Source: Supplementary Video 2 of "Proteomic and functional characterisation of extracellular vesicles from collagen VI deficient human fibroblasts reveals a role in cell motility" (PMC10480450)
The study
The authors compare the proteins in EVs released by skin fibroblasts from patients with collagen VI-related muscular dystrophy and from healthy controls, and test whether adding EVs affects the motility of healthy fibroblasts.

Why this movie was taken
It is the untreated condition of the cell tracking series: healthy human primary skin fibroblasts with no EVs added. The other movies in the series show control cells given EVs from control or patient cells. Cells were grown in a two-well silicone insert, which was removed to leave a 500 µm cell-free gap (the "wound"). Red is Cell Tracker Deep Red, a dye labelling the cells. White balls are Imaris spots marking the computed centre of each tracked cell; thin lines are their tracks (the meaning of the yellow-to-white colour bar is not stated). Single panel, shown as a tilted 3D view of confocal stacks (20 sections, 4.5 µm step), one every 10 min for 17 h. A scale bar is at lower left; its value is not given in the text.

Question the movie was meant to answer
How do untreated fibroblasts on either side of the gap behave over 17 h, in speed and direction of movement?

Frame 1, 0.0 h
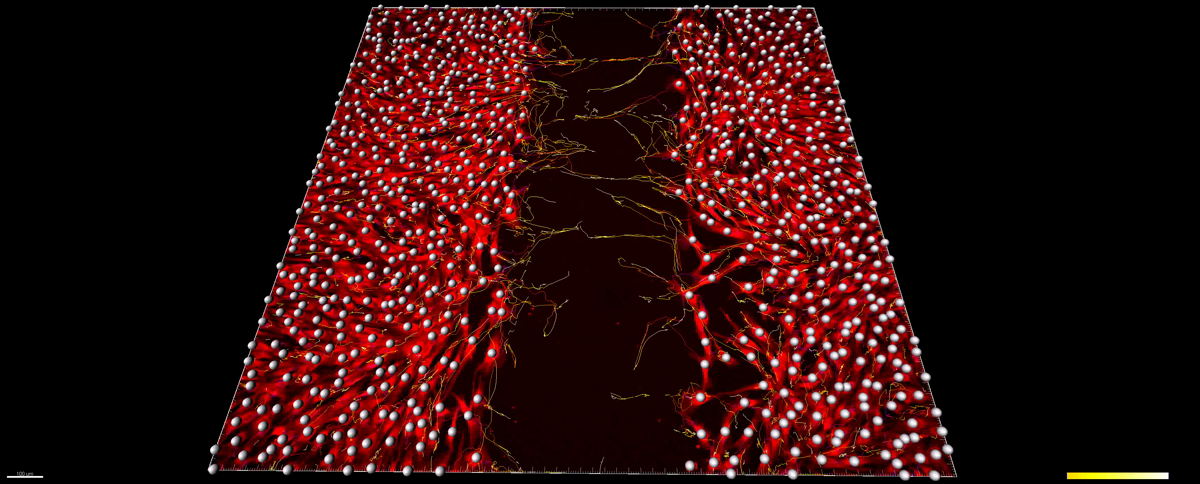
Dermal fibroblasts are the migratory, matrix-making cells that repair skin, and here two confluent sheets of healthy ones face a gap left by lifting out a silicone insert. No cells were cut, so the main cue is probably free space: a cell at the border loses contact on one side, can extend a lamellipodium there through Rac-driven actin assembly, grip through integrins and pull its body forward by myosin contraction. Fibroblasts lack the stable junctions of epithelia, so border cells can leave singly, while crowded cells behind them are hemmed in by neighbours. With no EVs added, the movie gives the baseline speed and direction against which EV effects are judged.

At the start the gap holds no cell bodies. Cell Tracker Deep Red shows tightly packed spindle cells in locally aligned streams, while some border cells lie parallel to the edge, probably guided by the former insert wall. Part of one margin is looser, with stretched cells around open pockets, so the two fronts do not start equally dense.

The lines already crossing the empty gap must be tracks computed from later frames. They are long and gapward from the borders but short within the sheets, suggesting that movement will be strongest at the edges.

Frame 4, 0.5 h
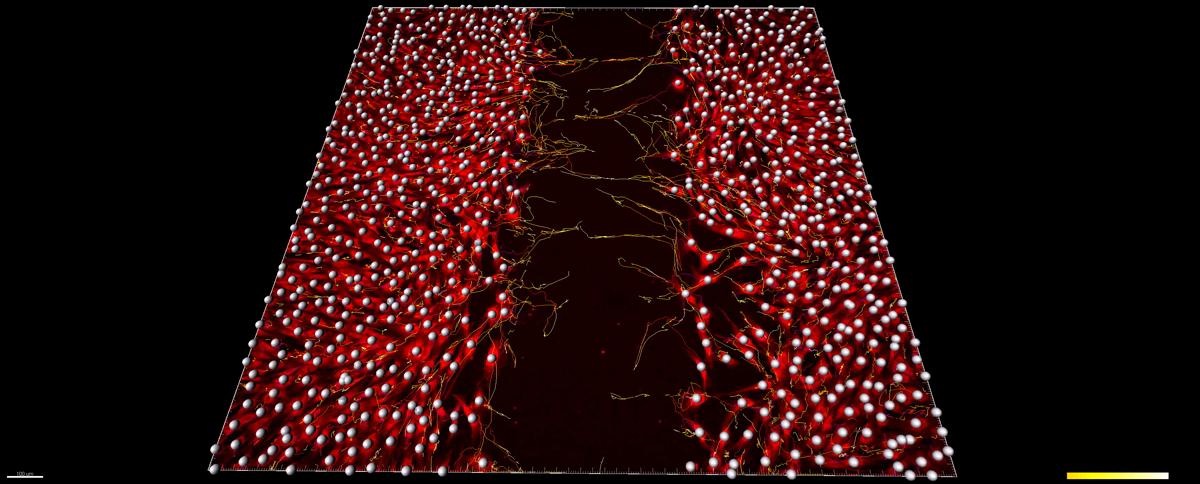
The border fibroblasts have barely begun to move after half an hour. The outermost cells of the dense margin have shifted gapward by only about 8 µm and those of the looser margin by less, while cells deeper in have hardly moved. The gap still holds no cell bodies, and both margins keep their shape, including the stretched cells around open pockets on the looser side. This fits how fibroblasts crawl: in other work they typically cover about 10 to 30 µm per hour, so 30 minutes would bring even an active cell only a small part of the way across 500 µm. Border cells may also still be polarizing, building protrusions and new adhesions before their bodies follow, but thin lamellipodia are not resolved here.

Within the sheets, cell centres shift only slightly and without a shared direction, and the aligned streams persist, consistent with crowded cells jostling in place. A few centres sit closer together or newly paired, but this could be tracking error, so it is not evidence of division. Cell Tracker looks somewhat dimmer overall, more likely from bleaching or display than from cell loss.

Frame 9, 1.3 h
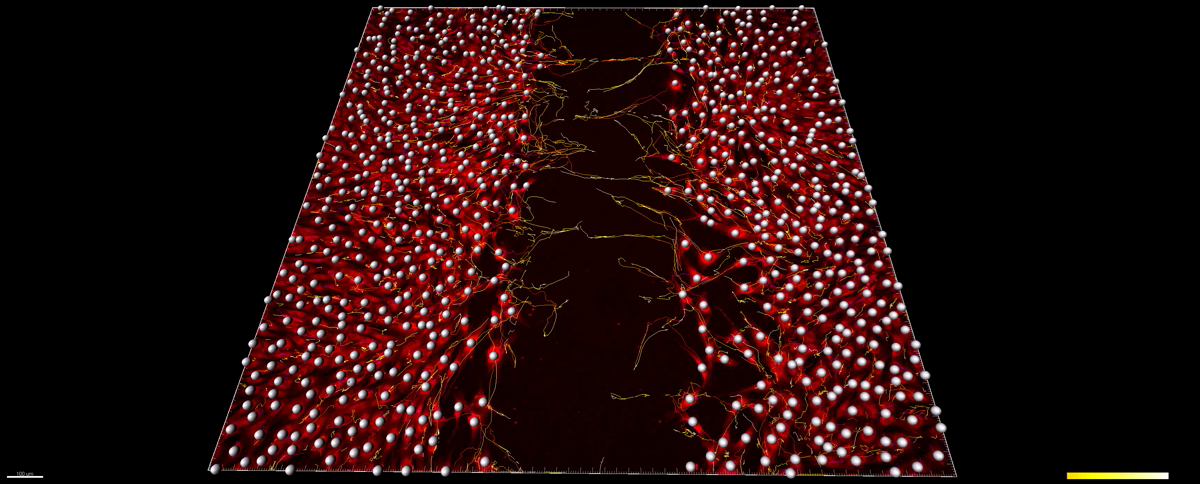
The fibroblasts are starting their response along both borders: the outermost cells are creeping into free space while those a few rows behind stay put. Since the start the outer row has advanced about 15 µm on the dense margin and about 10 µm on the looser one, roughly 10 µm per hour, well under a cell length. On the looser margin, several stretched cells beside the open pockets have shifted gapward in small steps, while others hardly moved. Their bodies are probably being drawn forward over adhesions already made ahead of them, though no broad lamellipodium can be resolved.

The denser margin keeps pace even though many of its cells still lie along the edge, so close packing is not delaying its outer row. Beyond about 80 µm behind either border, the median cell shows almost no gapward shift and centres jostle without a shared direction, so there is no sign of a sheet pushing or being pulled from the front. One compact, bright cell at the border remains rounded; it may be poorly spread, and it has not divided.

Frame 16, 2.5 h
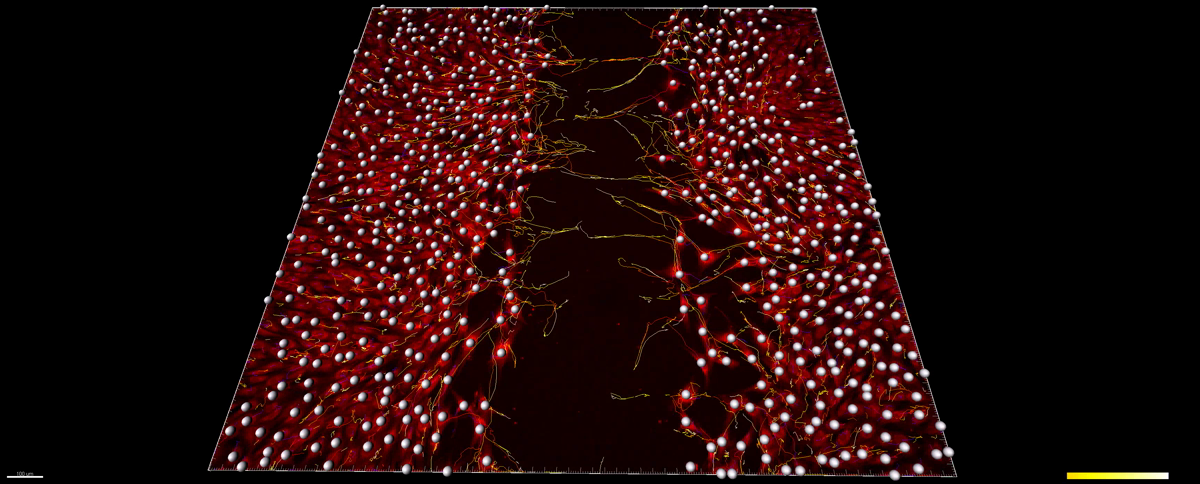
The fibroblasts are now moving out as individuals from slowly creeping borders, while the cells behind do not follow as a sheet. On the looser margin, one border cell travels steadily toward the gap until about 2.3 h and then slows, covering roughly 40 µm. That is brisker than the typical range I quoted earlier. Its neighbour moves about as persistently, but along the margin, while a third cell close by hardly shifts. Free space therefore permits movement without setting every cell's heading. Each cell probably follows its own dominant protrusion, and long processes shared across the pockets may guide or tether it.

The opposite margin also has stretched cells around pockets, and its outer row, packed stretch included, has edged gapward by about as much as the looser side, roughly 10 µm in this interval. Within both sheets the streams persist. Spots have thinned in some areas that still hold dye-filled cells, so missed detection as the dye dims is likelier than cell loss.

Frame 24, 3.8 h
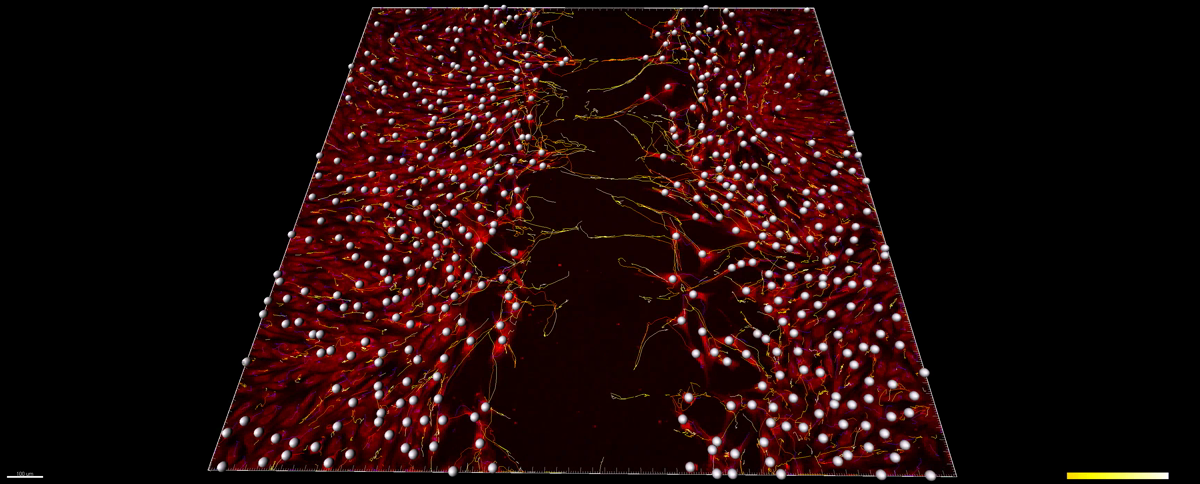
The first clear invasion of the free space is now under way, at the end of the gap farthest from the viewer. Border fibroblasts from both margins have moved gapward there, the leaders by roughly 50 to 65 µm, or about 40 to 50 µm per hour. The dense margin thus releases leaders as readily as the looser one, in line with the steady creep of its outer row since the start. Packing does not hold that row back; what singles out a leader is probably a stable dominant protrusion, which is not resolved here.

On the looser margin, the leader seen earlier edges on more slowly, while the brightly labelled cell behind it stays put. Deeper in, a spindle-shaped cell has drawn gapward along its own long axis, suggesting that existing polarity helps set heading. The several spots now strung along it may be over-detection or close followers, so they do not show division.

The packed interiors keep their alignment and show no shared drift, so there is still no sign of collective sheet migration.

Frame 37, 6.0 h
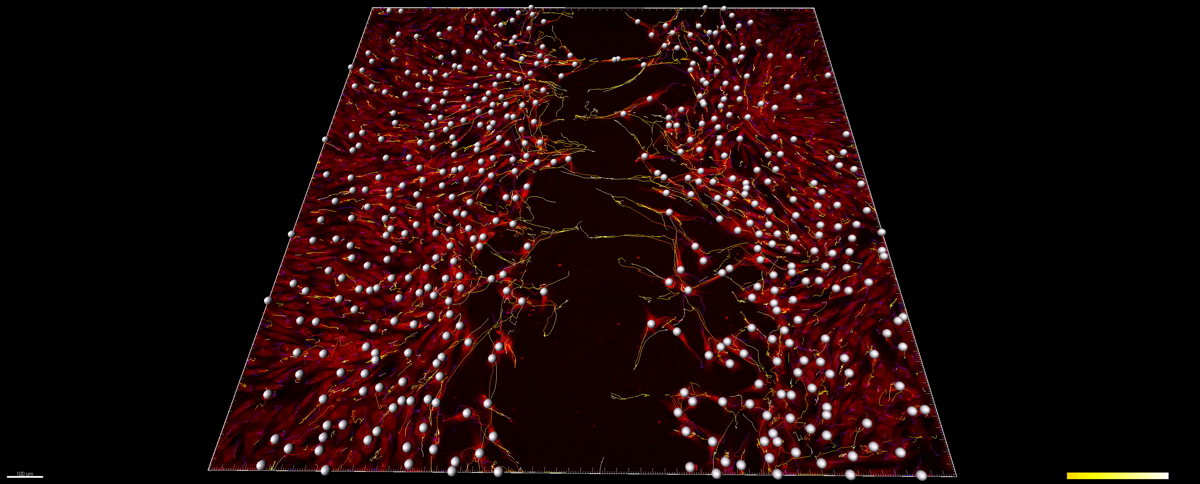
Border fibroblasts from both margins are now clearly invading the gap, still as separate cells or loose files. At the far end, a leader from the looser margin covers about 100 µm, nearly 50 µm/h, and approaches mid-gap, where two adjoining spots may mark one stretched cell. On the same margin, the compact bright cell that was rounded earlier has stretched into a spindle and set off about 80 µm behind another leader, so it was a slow spreader rather than a dying cell. Nearer the viewer, another cell swings gapward and travels about 75 µm, roughly 35 µm/h. A neighbour trails it, perhaps along the same adhesive or matrix-coated path, though no matrix is labelled here. The opposite margin also releases cells over comparable distances.

Heading still differs between neighbours. One elongated cell slides along the looser margin toward the junction of several long processes, while cells at that junction and around the nearest pocket hardly move. Cell contacts or processes probably guide some cells and tether others, so free space does not act as a simple directional cue.

The packed interiors keep their streams without shared drift, so the advance still comes from the edge. In the dense interior, two cells ball up brightly for only about 10 minutes, near 4.2 and 4.7 h, and paler paired bodies appear soon after. They are candidate divisions, unconfirmed without a nuclear label.

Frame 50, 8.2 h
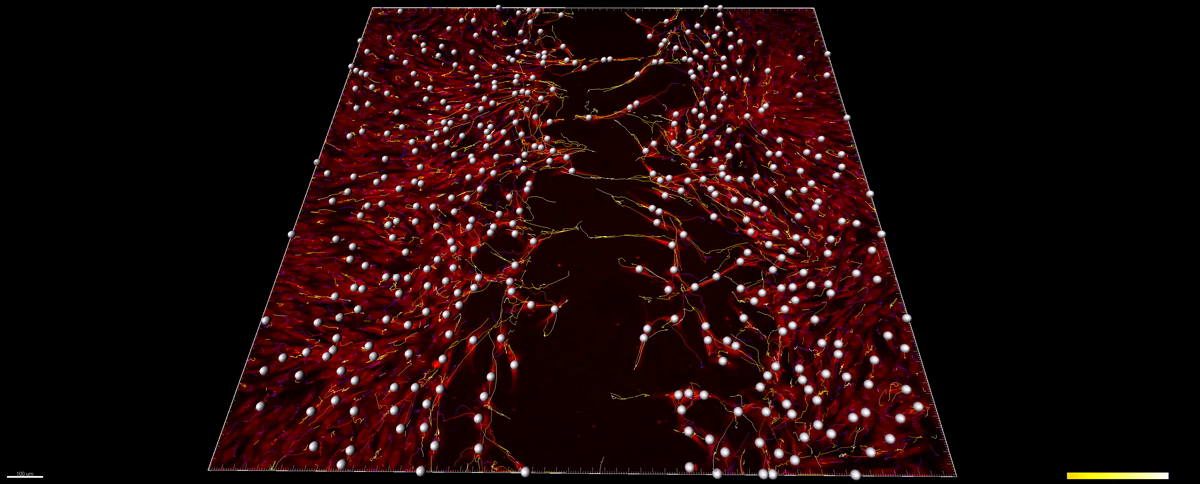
Single fibroblasts keep invading, but in bursts: a cell can travel quickly, then pause. On the looser margin, a cell leaves the junction of long processes and moves gapward roughly 85 µm by about 7.5 h, then nearly stops. The cells that hardly moved there were therefore not permanently tethered. Such stop-and-go probably reflects cycles of protrusion, adhesion and rear release. Farther away, a stretched leader from the same margin covers about 105 µm, nearly 50 µm/h, crosses mid-gap at about 7.3 h, and slows by 8 h. In the file beyond it, the looser-margin leader gains only about 25 µm, while a dense-margin cell comes some 80 µm toward it.

Behind these leaders, two cells cross an open pocket to join an existing strand, and others shift along a long process toward the junction. Cells and processes thus probably serve as paths. At the nearest pocket, several cells gather at its gapward corner, where a thin process now points into free space.

On the opposite margin near the viewer, cells stretch into a file running mostly along the edge. The packed interiors show no shared drift.

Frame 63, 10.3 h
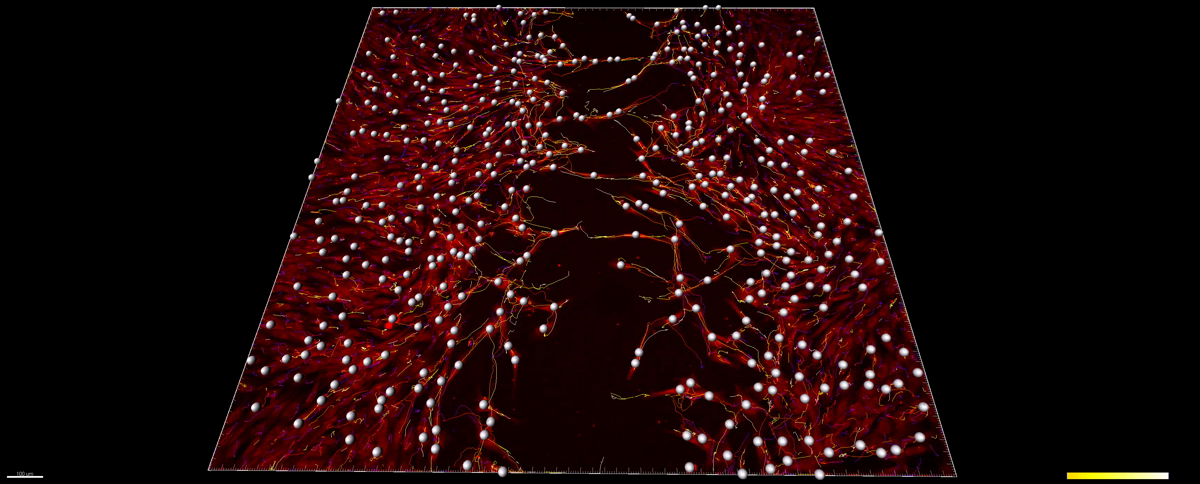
Fibroblasts from opposite margins are now meeting across the far part of the gap, making strands of single cells instead of a closed front. At the far end one file almost spans the space. Nearby, the looser margin's leader, already past mid-gap, slows to about 30 µm in 2 h as a dense-margin cell comes toward it, and by 10.3 h labelled cytoplasm seems to run unbroken between them, apparently the first bridge. Closer in, a cell leaves the dense margin while another from the looser margin travels roughly 100 µm, fastest before 9.3 h.

Other cells confirm that heading is individual. Below the junction of long processes, a leader and its close follower slide steadily about 65 µm, more along the gap than across it. The dense-margin leader facing them stops going forward, turns and slides about 55 µm along the gap too, while the cell behind it advances some 55 µm along their shared strand and takes over the tip. Followers thus reuse a path the leader leaves. At the nearest pocket, the clustered cells bunch into a bright, spiky mass by 9.3–9.7 h, then spread again without advancing. Contraction or overlap is likely; division cannot be judged without a nuclear label.

The interiors still show no shared drift.

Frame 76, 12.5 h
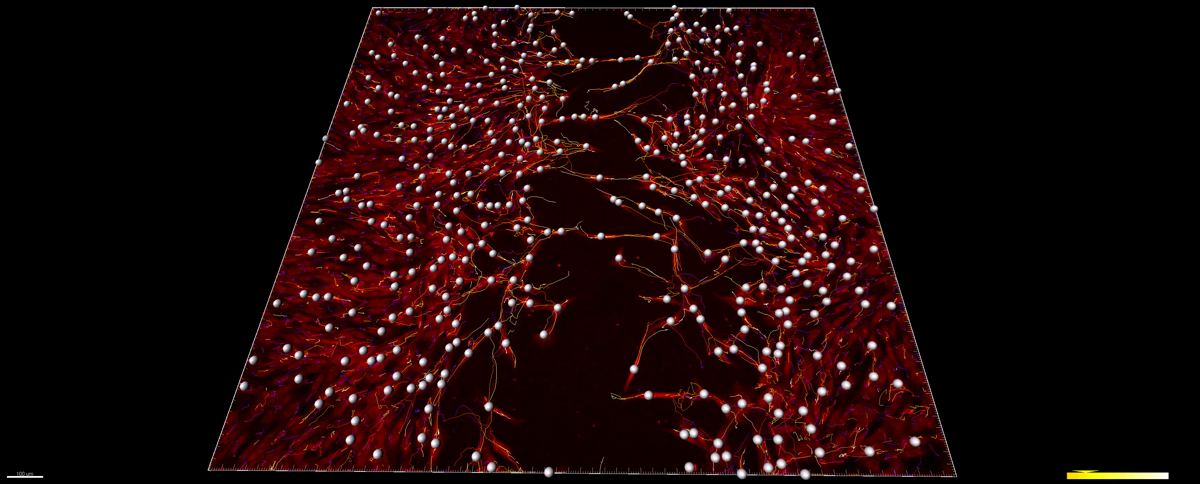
The fibroblast strands are lengthening across the gap while much of it stays open: a far strand now stays bridged from side to side, and elsewhere a few cells move as most leaders pause. Mid-gap, a looser-margin cell crawls roughly 90 µm at a fairly steady pace toward the dense-margin leader, which has itself edged only slightly forward, leaving about 100 µm between their bodies. A follower trails along the same strand.

The bunched cells at the nearest pocket finally release a leader. It advances roughly 70 µm, nearly all between 11.3 and 12.2 h, along the thin process that already pointed into free space, then stops, with others strung out behind. That order suggests the protrusion had anchored before contraction pulled the body forward.

The cell sliding along the gap stalls by about 11.3 h. It carries a single spot from 10.7 h on, so the "close follower" I described may have been a double detection. The packed interiors still show no shared drift, so the advance remains individual.

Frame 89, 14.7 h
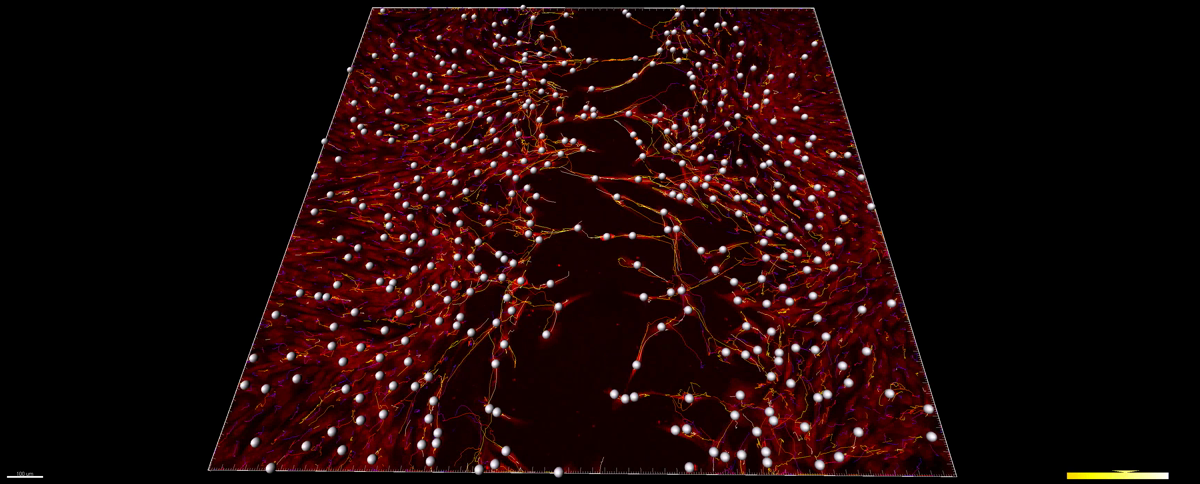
Free space still fills from both sides, but a leader's gain is not always permanent: one fibroblast is now backing away. On the looser margin, a cell projecting into open gap retreats roughly 50 µm toward its own strand, gradually at first and mostly after 14.0 h. Weak adhesion at its tip, or contraction against the attached rear, could explain this; no neighbour visibly meets it, so contact inhibition is unlikely.

Other cells advance. At the far end, one from the same margin crawls roughly 75 µm toward the dense sheet. Nearest the viewer, the leader on the thin process restarts after its pause, gaining roughly 55 to 75 µm; the spots multiplying along its body could be over-detection rather than followers. In the mid-gap strand, the dense-margin leader resumes, gaining about 45 µm, while the opposing leader slips back slightly and a follower closes up behind it.

The body of the sliding cell below the junction stays stalled, but its long tapered process points at the leader nearest the viewer, whose advance carries it into the tip at about 13.7 h. The two seem to stay in touch or very close, an encounter that could alter how either cell moves.

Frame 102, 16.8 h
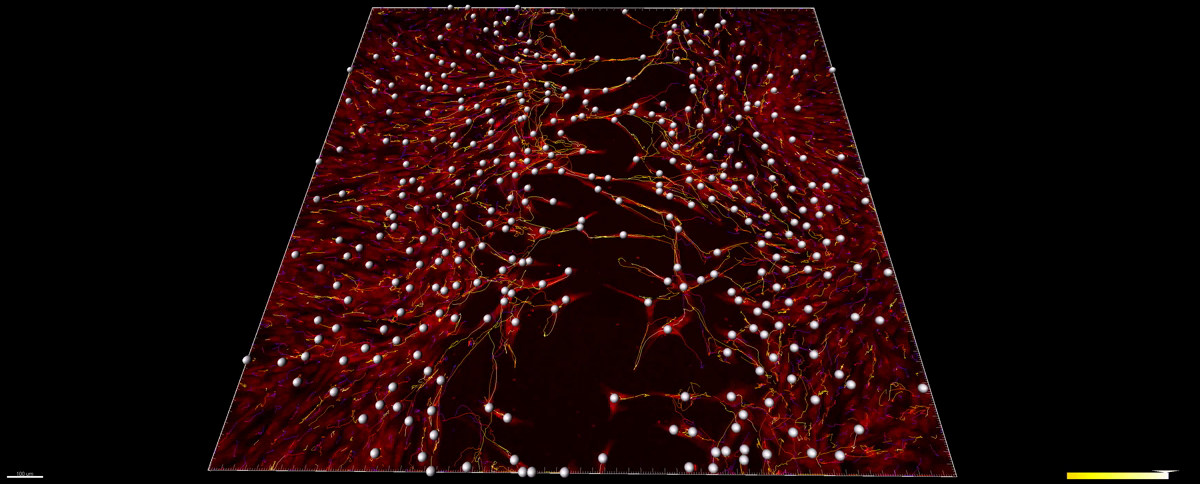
Meetings between untreated fibroblasts now shape the result: some cells stay joined as thin bridges, while another recoils. The stalled sliding cell, whose process had been touching the leader nearest the viewer, loses that contact by 15.0 h and springs back about 85 µm toward the junction by 15.8 h, near 100 µm/h, becoming broad and many-pointed by 16.2 h. In contact inhibition of locomotion, tension built up at a contact can make the protrusion collapse suddenly (PMC4509518). That fits here, but simple loss of adhesion under rear contraction would look similar.

In the mid-gap strand, the looser-margin leader gains about 45 µm by 15.5 h, when a labelled process first joins it to the dense-margin leader. It then slows sharply, and from 15.8 h the dense-margin cell grows a new process away from the contact, again as contact inhibition would predict. Two strands farther away also seem to reach the dense sheet.

The cell that was already backing away withdraws a further 75 µm or so, while its neighbour extends a long process gapward with little body movement. A dense-margin cell advances roughly 40 µm, mostly by 15.7 h. Nearest the viewer, the leader's extra spots collapse to one, favouring over-detection. Without added EVs, closure remains patchy at 16.8 h, driven by individual edge cells.

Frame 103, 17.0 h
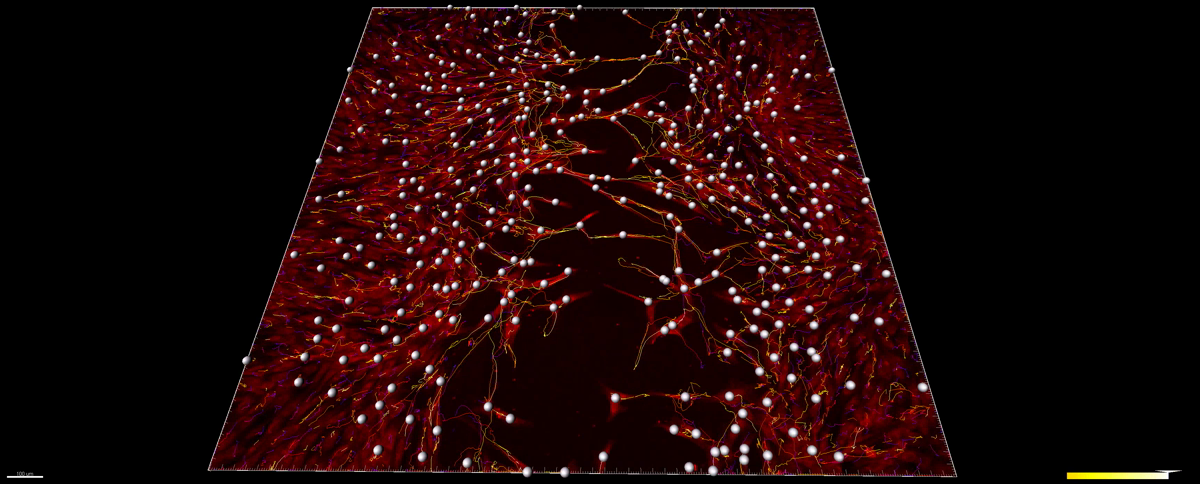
The fibroblasts do not visibly change course in this last 10 minutes, so the untreated run ends with the gap bridged in places but still open. The retreating and stalled looser-margin cells hold nearly still, as does the leader nearest the viewer, and the packed interiors still show no shared drift.

New double spots on the broad cell below the junction and on the retreating cell appear within bodies that keep their shape. Split detection is likelier than division, since in other work fibroblasts round up before dividing. In the mid-gap strand, the two adjoining spots become one with no visible change in the dye. The leaders had arrived from opposite margins as separate cells, so a missed detection where they overlap is likelier than one cell, but where each body now ends cannot be told.

Overall, the baseline is intermittent, individual movement: edge cells enter free space, pause and sometimes reverse, probably as protrusion, adhesion, contraction and contact with other cells shift in balance, while crowded cells behind them mostly jostle in place.

